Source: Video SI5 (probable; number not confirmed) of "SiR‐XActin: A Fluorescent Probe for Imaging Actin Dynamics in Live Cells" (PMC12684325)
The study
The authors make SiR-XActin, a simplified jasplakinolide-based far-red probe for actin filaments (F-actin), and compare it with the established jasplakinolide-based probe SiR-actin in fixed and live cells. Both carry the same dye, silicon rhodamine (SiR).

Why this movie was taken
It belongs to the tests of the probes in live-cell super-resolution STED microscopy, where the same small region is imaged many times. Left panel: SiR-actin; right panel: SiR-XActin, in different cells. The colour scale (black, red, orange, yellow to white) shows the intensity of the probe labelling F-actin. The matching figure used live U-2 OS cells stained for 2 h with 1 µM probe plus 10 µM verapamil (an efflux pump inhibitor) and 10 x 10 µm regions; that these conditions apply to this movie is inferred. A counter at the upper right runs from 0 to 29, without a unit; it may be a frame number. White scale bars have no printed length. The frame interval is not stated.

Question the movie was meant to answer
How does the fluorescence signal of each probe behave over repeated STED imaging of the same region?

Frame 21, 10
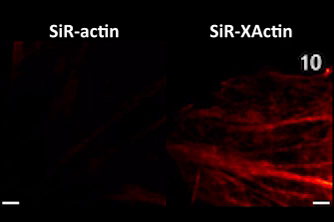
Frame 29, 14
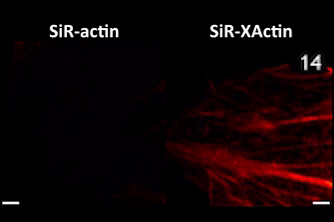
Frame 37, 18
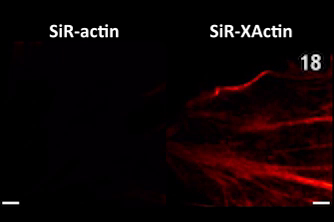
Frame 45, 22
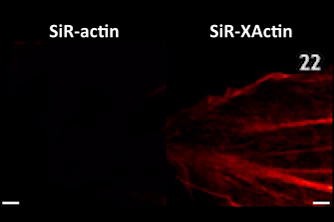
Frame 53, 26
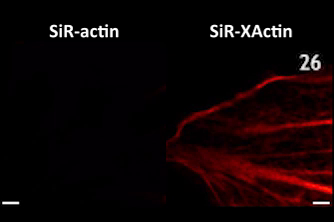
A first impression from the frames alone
A faint spread sheet collapses within about one counter step into a sharp, continuous F-actin cable that brightens against bleaching. Seen: a dim, broad rim band at clock 17 becomes a thin, bright, inward-curved line at clock 18. The edge lies further in and the zone behind it stays actin-poor, while interior bundles do not brighten. Earlier notes estimated that peak signal doubles while total margin signal rises by only about a fifth. Known: actin can be bundled as a lamellipodium retracts, so the class of event is not new. Inference: near-conserved signal favours compaction of existing filaments over new assembly. The abruptness suggests a threshold failure, such as loss of adhesion or a sudden rise in tension, rather than gradual bundling. It also shows that a jasplakinolide-derived label permits large, fast reorganisation. An upturned or folded edge remains a real alternative.

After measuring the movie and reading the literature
Cell edge sheet gathers into bright actin line
In one living cell, once, a dim, spread rim of actin at the edge drew inward and became a thin bright line within one frame step, which looks like ordinary retraction or folding of a short-lived protrusion rather than a new process.

What cannot be tested comes first. The movie has no depth stack, membrane, myosin or adhesion marker, second actin reporter or raw counts. It can show that one cell edge changed shape; it cannot show why.

Spreading cells push out thin sheets of actin and pull them back. The upper margin of this one SiR-XActin cell does so once in full view. A dim margin moves outward, unevenly, over clocks 7 to 17; at clock 18 it draws in and becomes a thin bright line. Each of the 30 unique images is shown twice, so this is a single imaging step.

The event is real. The mean peak rises 2.33-fold, the half-maximum width falls from 12.5 to 4.5 pixels, and in-cell area falls by 26%. The central edge moves in by 9 to 13 pixels. Bulk fibres, interior sharpness and position hardly change. It is not uniform: one stretch (x 250-262) did not narrow, and the line had widened again a frame later.

Narrowing favours gathering of actin already present. But integrated signal also rises, 1.28-fold over the margin and 1.46-fold in the outer band, the largest gain of 29 steps, after a rise that began at clock 14. A hidden display floor could shrink that gain to 1.04. Conservation is neither proved nor refuted. Little bleaching opposed the brightening, since bulk signal was nearly flat by then.

'Threshold failure' goes beyond one event. A frame may last about five seconds (inferred), and peak and signal were already rising. Folding is as likely as flat bundling: the edge is pleated at clock 0, a cable crosses over interior fibres at clocks 1 to 3, and flaps appear at clocks 21 and 22.

Repeats are weak. Of three margin zones measured, one narrowed and brightened, the left gained a line with 1.56-fold more signal and no width measurement, and the lower left did not concentrate. The cable present at clock 0 dimmed as it moved in. None of five other movies is comparable.

The source paper uses this movie for photostability; Figure 3d plots mean intensity per frame. The nearest opened work, PMC8553091, models lamellipodial actin compacting into arcs; edge cycles and ruffle retraction are also described. What remains new is one measured example with this probe. I regard it as ordinary edge retraction.

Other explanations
1. Upturned or folded edge (peripheral ruffle), about 40%, one of the two forms of the best explanation. For: triangular pleated bright edge at clock 0, a cable crossing over interior fibres at clocks 1-3, irregular flaps above the edge at clocks 21-22, and integrated gain. Against: the clock-18 line is thin and continuous. Decisive test (z-stack) not available.

2. New assembly or fresh probe binding as the main cause, about 15%. For: signal x1.28-1.46 with flat bulk signal, signal already rising, and the left-margin line with x1.56. Against: width falls to about a third and in-cell area by 26%. Decisive test (raw counts, second reporter) not available.

3. Artefact (repeated frame, field-wide focus or stage jump, display rescaling, saturation), about 3%. Against: interior shift 0.3 px, stable sharpness and bulk intensity, few saturated pixels.

4. Abrupt threshold failure of adhesion or tension, about 8%. For: largest peak step of 29. Against: 1 event; the peak and signal were already rising the step before; one frame may last about 5 s (inferred); no adhesion or myosin marker. Untested.

5. Light damage from STED causing the retraction, about 15%, compatible with the best explanation. For: heavy repeated exposure. Against: a bright cable was already at the margin at clock 0. No low-dose control.

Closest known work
Nearest opened: PMC8553091 (passages), a lamellipodial network model in which filaments align and compact into arc bundles; it cites experiments in which microspikes collapse into arcs even under blebbistatin. Same: sheet actin reorganises into a bundle parallel to the edge. Different: simulation, at the lamellipodium-lamella boundary, not the outermost edge.

PMC4167701 (opened, passages): cycles of lamellipodial advance and retraction with circumferential actin fibres, and ruffling where adhesion is poor. Same: advance-retract cycle at a free edge. Different: mainly membrane and integrin signals, no integrated F-actin measure in the passages read.

PMC12752515 (opened, passages): retracting lamellipodial ruffles, limited by Rap2 through RhoA. Same: ruffle retraction. Different: cell type and markers.

PMC3718327 (opened, passages): review; transverse arcs in U2OS cells form by end-to-end annealing of short lamellipodial bundles. Same: lamellipodial actin becoming arcs in this cell line. Different: mechanism.

PMC3914813 (not opened; search abstract): transient lamellipodia repeatedly appear and retract.

Left as new: only one measured STED example with this probe (peak x2.33, signal x1.28-1.46, width to about a third in one frame). No new mechanism. From memory, not tested: accounts of leading-edge arcs forming with myosin II as the edge retracts.

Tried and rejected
Duplicate or spliced frames (each image is simply shown twice). Drift, field-wide focus change and saturation. Dependence on the inner limit: ratio stays x1.26-1.28. Display floor: lowers the gain to x1.04 at 20 grey levels per pixel, so mass conservation cannot be tested from this file. Repeats: five other movies not comparable; lower-left margin shows no concentration; left margin not measured for width. The SiR-actin panel cannot serve as control: total displayed signal falls from 137.6 to 4.8 by clock 18.

